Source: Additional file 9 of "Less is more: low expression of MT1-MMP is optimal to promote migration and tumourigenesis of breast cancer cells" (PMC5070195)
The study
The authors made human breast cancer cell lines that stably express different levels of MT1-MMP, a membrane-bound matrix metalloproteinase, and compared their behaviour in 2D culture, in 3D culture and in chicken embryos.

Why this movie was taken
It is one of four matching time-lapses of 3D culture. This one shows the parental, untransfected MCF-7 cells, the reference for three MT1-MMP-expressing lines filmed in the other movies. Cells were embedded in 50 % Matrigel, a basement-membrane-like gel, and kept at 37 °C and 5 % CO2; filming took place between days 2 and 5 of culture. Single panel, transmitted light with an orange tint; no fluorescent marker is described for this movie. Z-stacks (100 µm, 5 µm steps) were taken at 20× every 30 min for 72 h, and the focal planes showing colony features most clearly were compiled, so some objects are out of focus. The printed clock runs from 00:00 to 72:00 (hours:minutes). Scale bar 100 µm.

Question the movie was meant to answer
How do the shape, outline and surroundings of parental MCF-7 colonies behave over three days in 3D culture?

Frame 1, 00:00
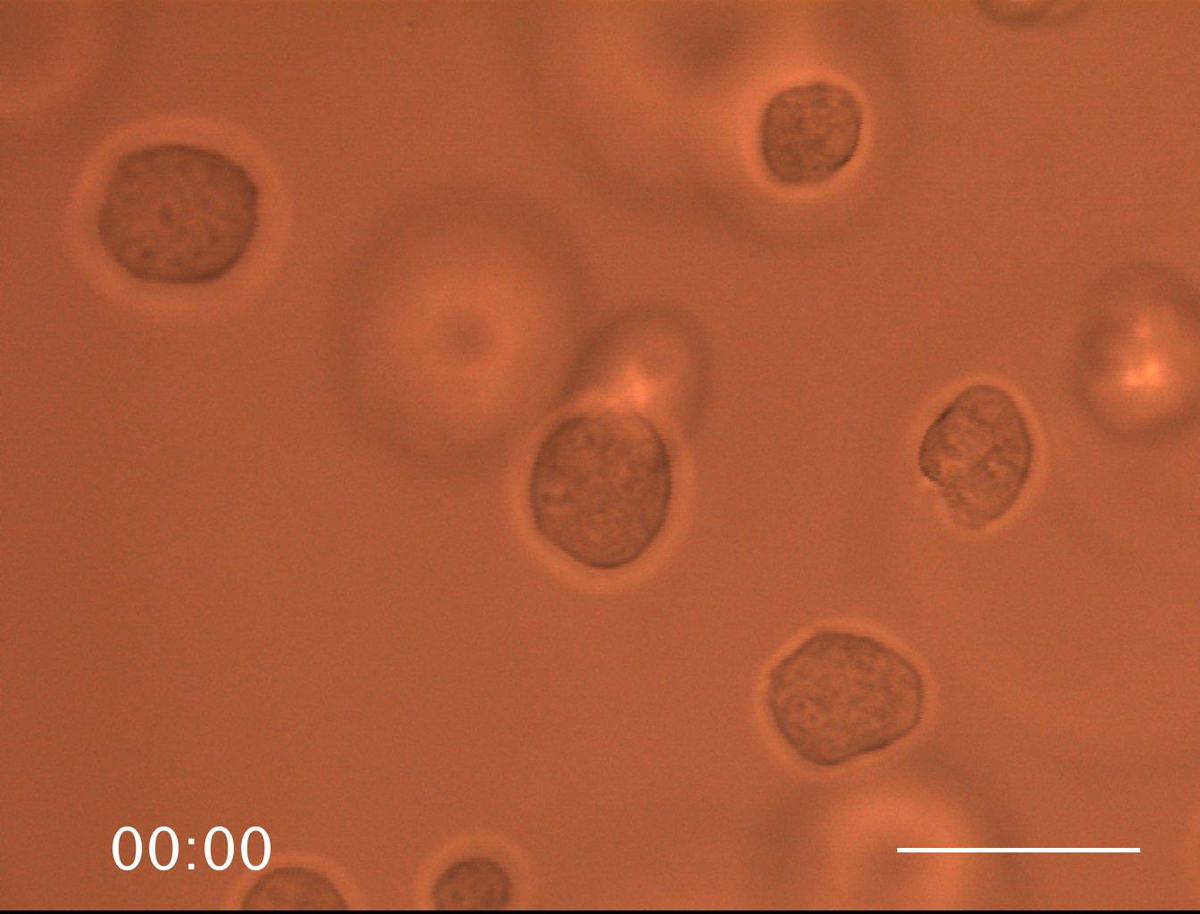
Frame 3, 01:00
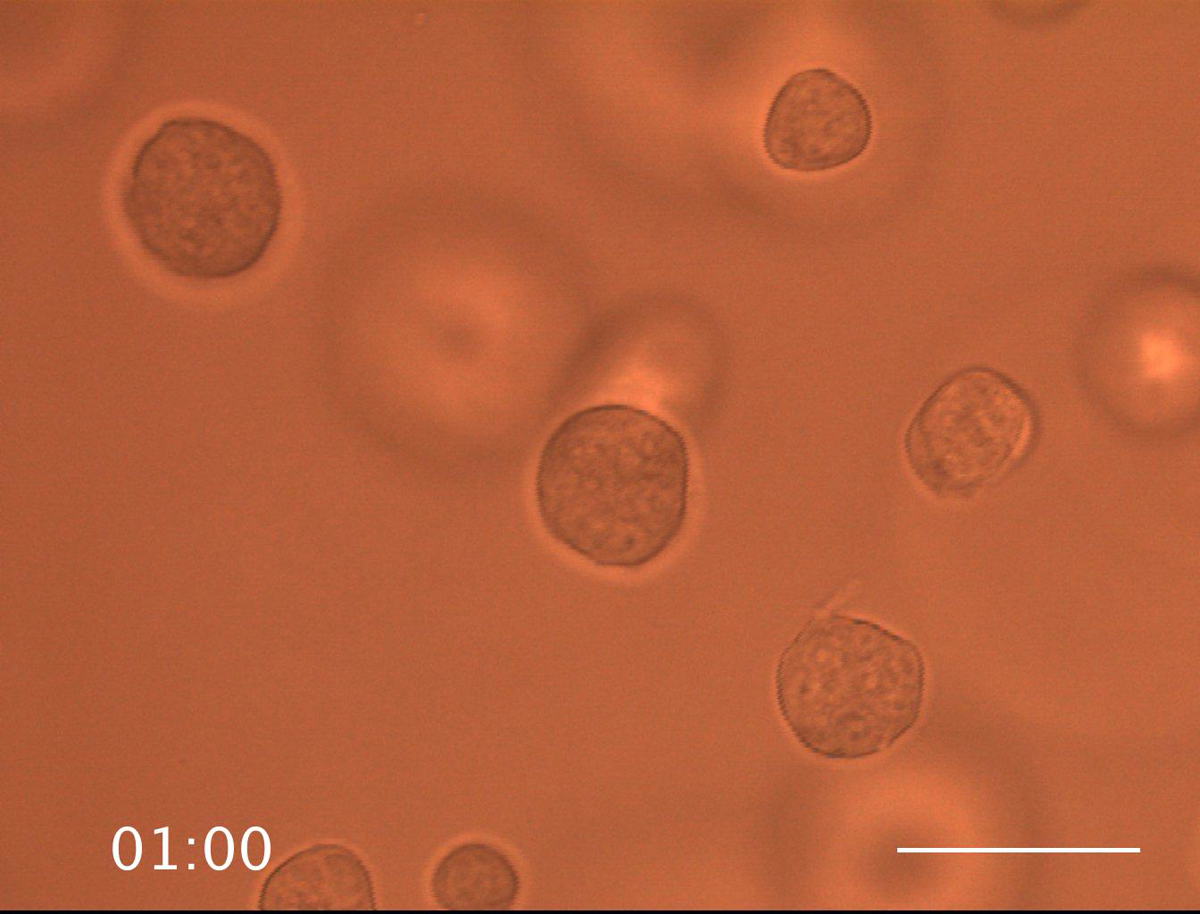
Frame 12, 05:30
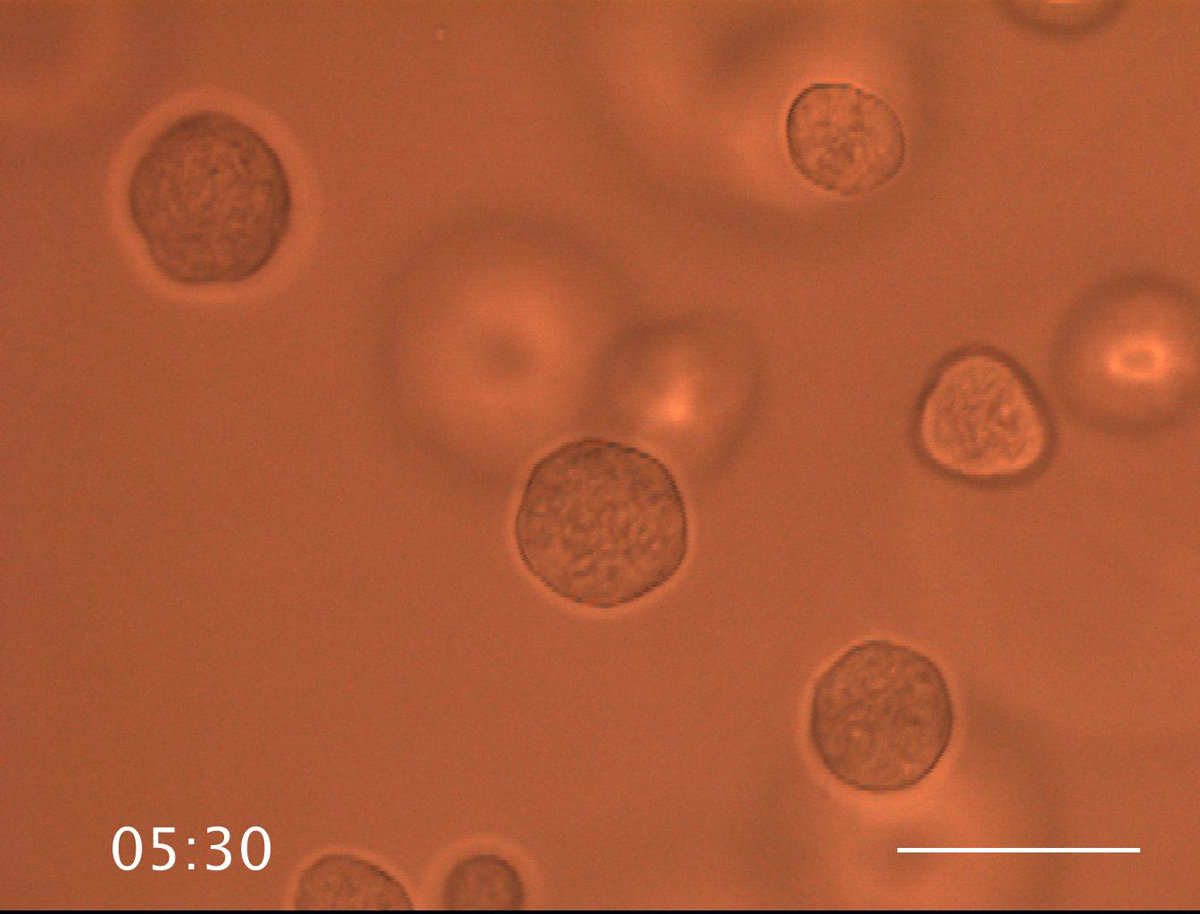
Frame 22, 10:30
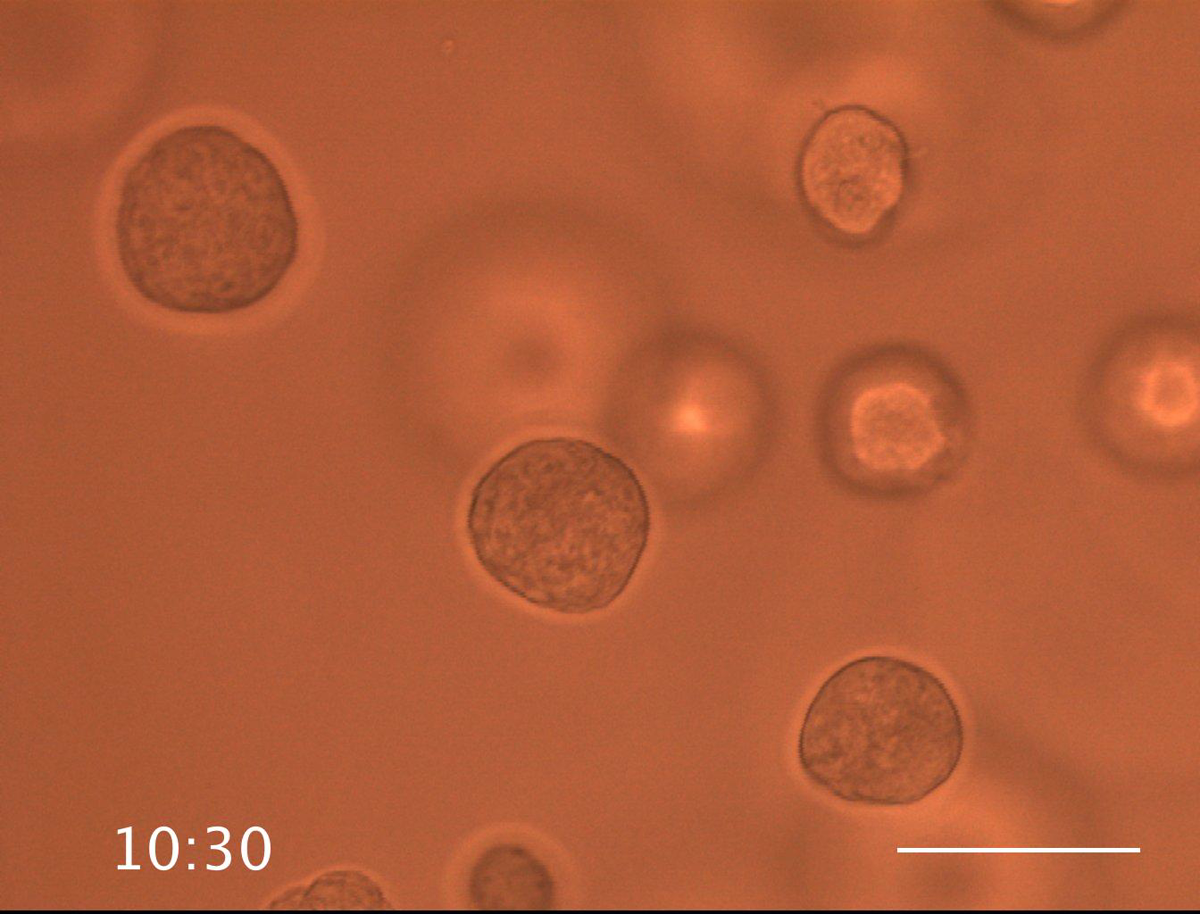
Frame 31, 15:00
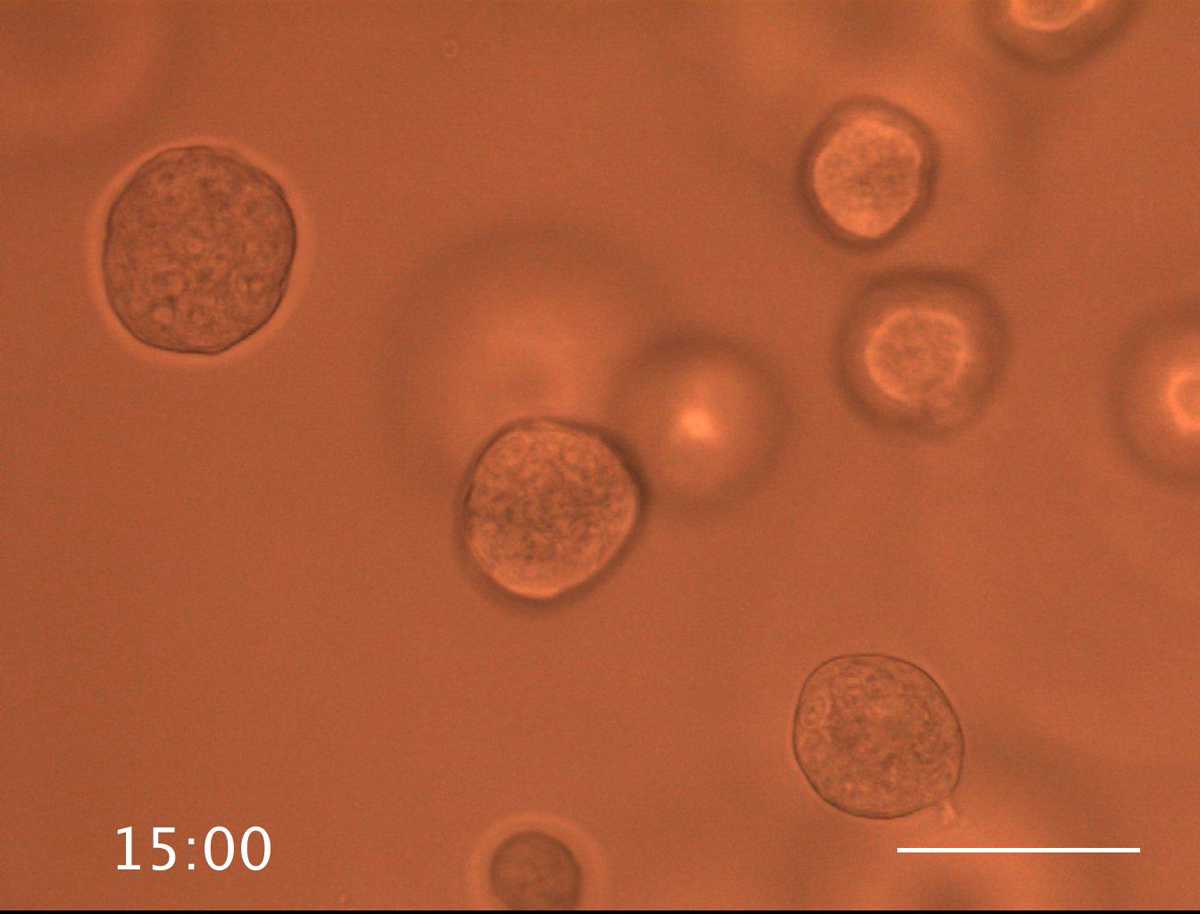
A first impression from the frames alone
Whole-colony travel nearly stops at about 28-36 h, near the time growth stops and before outlines become lobed. Seen: before about 30 h the far-left and central colonies travel tens of micrometres, the right-hand, upper and topmost colonies converge, and the small bottom colony moves a different way. Afterwards the centres of the clear colonies shift very little for the remaining ~36 h, with the small bottom colony stopping latest. Growth of the far-left and lower colonies levels off in the same window, and long-lived lobes follow from about 41 h. Inference: the colonies switch from a mobile, smooth, growing state to a static, lobed one. Coherent rotation, known from other epithelial spheroids in basement-membrane gel, could both average out the rim and move colonies, so its arrest could let lobes persist. Medium depletion, gel ageing or imaging stress are alternatives.

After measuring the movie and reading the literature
Breast cancer colonies churn inside, then slow
In one movie, all three measurable MCF-7 breast cancer colonies rearranged so fast for over a day that their interior was unrecognisable half an hour later, then slowed sharply within hours of when they stopped growing and their outlines roughened.

What cannot be tested comes first. No cells are labelled, planes were picked by hand, and there is no medium change or unfilmed control. So the cause of any slowing, and whether it produces the lobes, remains open.

The first reader saw colonies wander and then stop together at 28-36 h. Wandering and stopping are real: A and B travel up to 36-37 um per 12 h and later 3-11 um, in unrelated early directions, so stage drift is not the reason. The shared date is not: only B (1 of 3) steps at 30 h. A stops nearer 39 h and C near 9 h, while C goes on growing for 20 h. The small bottom colony slows near 40 h, with a poor fit.

Interior motion lines up better. In 3 of 3 parental colonies the grain of the interior is, for over a day, about as different from itself after 30 minutes as after 14.5 hours. Retention starts to rise at 31-35 h and reaches about 0.7, with half-rise at 34.4 h (C), 37.9 h (A) and, more gradually, 41.9 h (B). Radius stops rising at 30.5-37.5 h, sometimes before and sometimes after that onset. Roughness steps up at 35-40.5 h, 4-5.5 h after onset in all three, but falls back partly later in A and B. Core and rim slow together, and texture still renews within 1-2 h, so 'static' is too strong.

Focus choice could imitate part of this: a defocused neighbour also jitters more early. Against it as the main cause, C locks while A in the same frames has not.

Coherent rotation stays a guess. Half-hour frames cannot separate fast spin from churning; once patches match, no sustained spin is seen apart from a few degrees per hour in B.

One colony each in C1 and C2 slows at 53-55 h, in C1 together with its growth plateau. C3 does not repeat it: one colony locks briefly during growth and another holds intermediate retention while growing. So 4 of 5 colonies with both measures fit. C1's roughness measure moved the wrong way. A fixed external clock is disfavoured, but nutrient limits particular to a well, crowding or light are not.

I found no report of this in the passages read, Fig. 9 or Fig. S3. The nearest paper opened describes MCF-10A spheroids whose core jams with age while the edge stays fluid. This is a new case of a known kind, in few colonies.

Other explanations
1) Coherent rotation that stops (first reader): 0.25 as the nature of the early motion. Early frames decorrelate fully in 30 min, so fast rotation and disordered churning look alike. Once patches match there is no sustained spin: A 33-37 h 4.5 +/- 5.0 deg/h, C 31-39 h 0.1-1.6, but B 3.3 deg/h at 39-47 h, which is a hint in favour of a slow residual turn in one colony. A synthetic 5 deg turn was recovered.
2) Focal-plane selection artefact: 0.12 as main cause. For: planes were chosen for clarity, neighbour jitters more early. Against: texture contrast, different lock times in the same frames, parallel growth and outline changes.
3) One external clock (medium exhaustion, gel ageing, light): 0.35 as trigger. For: parental onsets within 4 h of one another. Against a fixed clock: C1 and C2 slow 15-20 h later under the same stated protocol. Well density, session and light dose are unknown.
4) Sickness of the parental colonies: 0.25 as contributor. For: growth stops; B's and C's areas fall late. Against: no widespread disintegration; texture still renews over 1-2 h.
5) Common stage or gel drift explaining travel: 0.03.
6) Fixed size threshold: 0.1; areas at slowing about 8,000 (A), 4,900 (C) and 20,000 um2 (C1).

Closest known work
Nearest: PMC8564056 (opened, passages). MCF-10A micro-spheroids in Matrigel-alginate are homogeneous and fluid-like at days 3-5 and develop a jammed, solid-like core with a fluid periphery at days 7-10. Same: growing breast spheroids slow with age. Different: cell line, stiffer gel, tracked nuclei, core only, invading edge. Left as new: in MCF-7, core and rim slow together over hours, near the growth plateau and just before roughening.
PMC12442610 (opened, passages): control DCIS spheroids jammed; RAB5A makes them fluid and rotating: the opposite, induced direction.
PMC4686989 (opened, passages): model of coherent rotation; cites Tanner 2012 and Wang 2013 on acinar rotation, neither available here, so published rotation arrest could not be checked.
PMC5338862 (opened, passages): aggregates coalesce in Matrigel; merging, not arrest.
PMC11665421 (not opened, search abstract only): solid-like non-invasive spheroids in small-pore gels.

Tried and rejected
Common drift (rejected for early travel). Synchronous travel arrest (rejected for A and C). Angular cross-correlation for rotation: early peaks at null level (0.13-0.2 vs null 0.15-0.20), uninformative early although a 20 deg synthetic turn is recovered. Patch flow for spin or rolling: no sustained spin once measurable, except a few deg/h in B. Debris as fiducial in other3: match falls to 0.2-0.3, discarded. Automatic contours lost both C2 colonies; hand-entered positions used for one. Roughness in C1 steps DOWN (0.029 to 0.022 at 47.5 h), opposite to the lobing seen by eye at 60-66 h; this counts against the link or against the measure. First edge-threshold segmentation failed. Core-first jamming not seen. C3 does not show a clean switch.

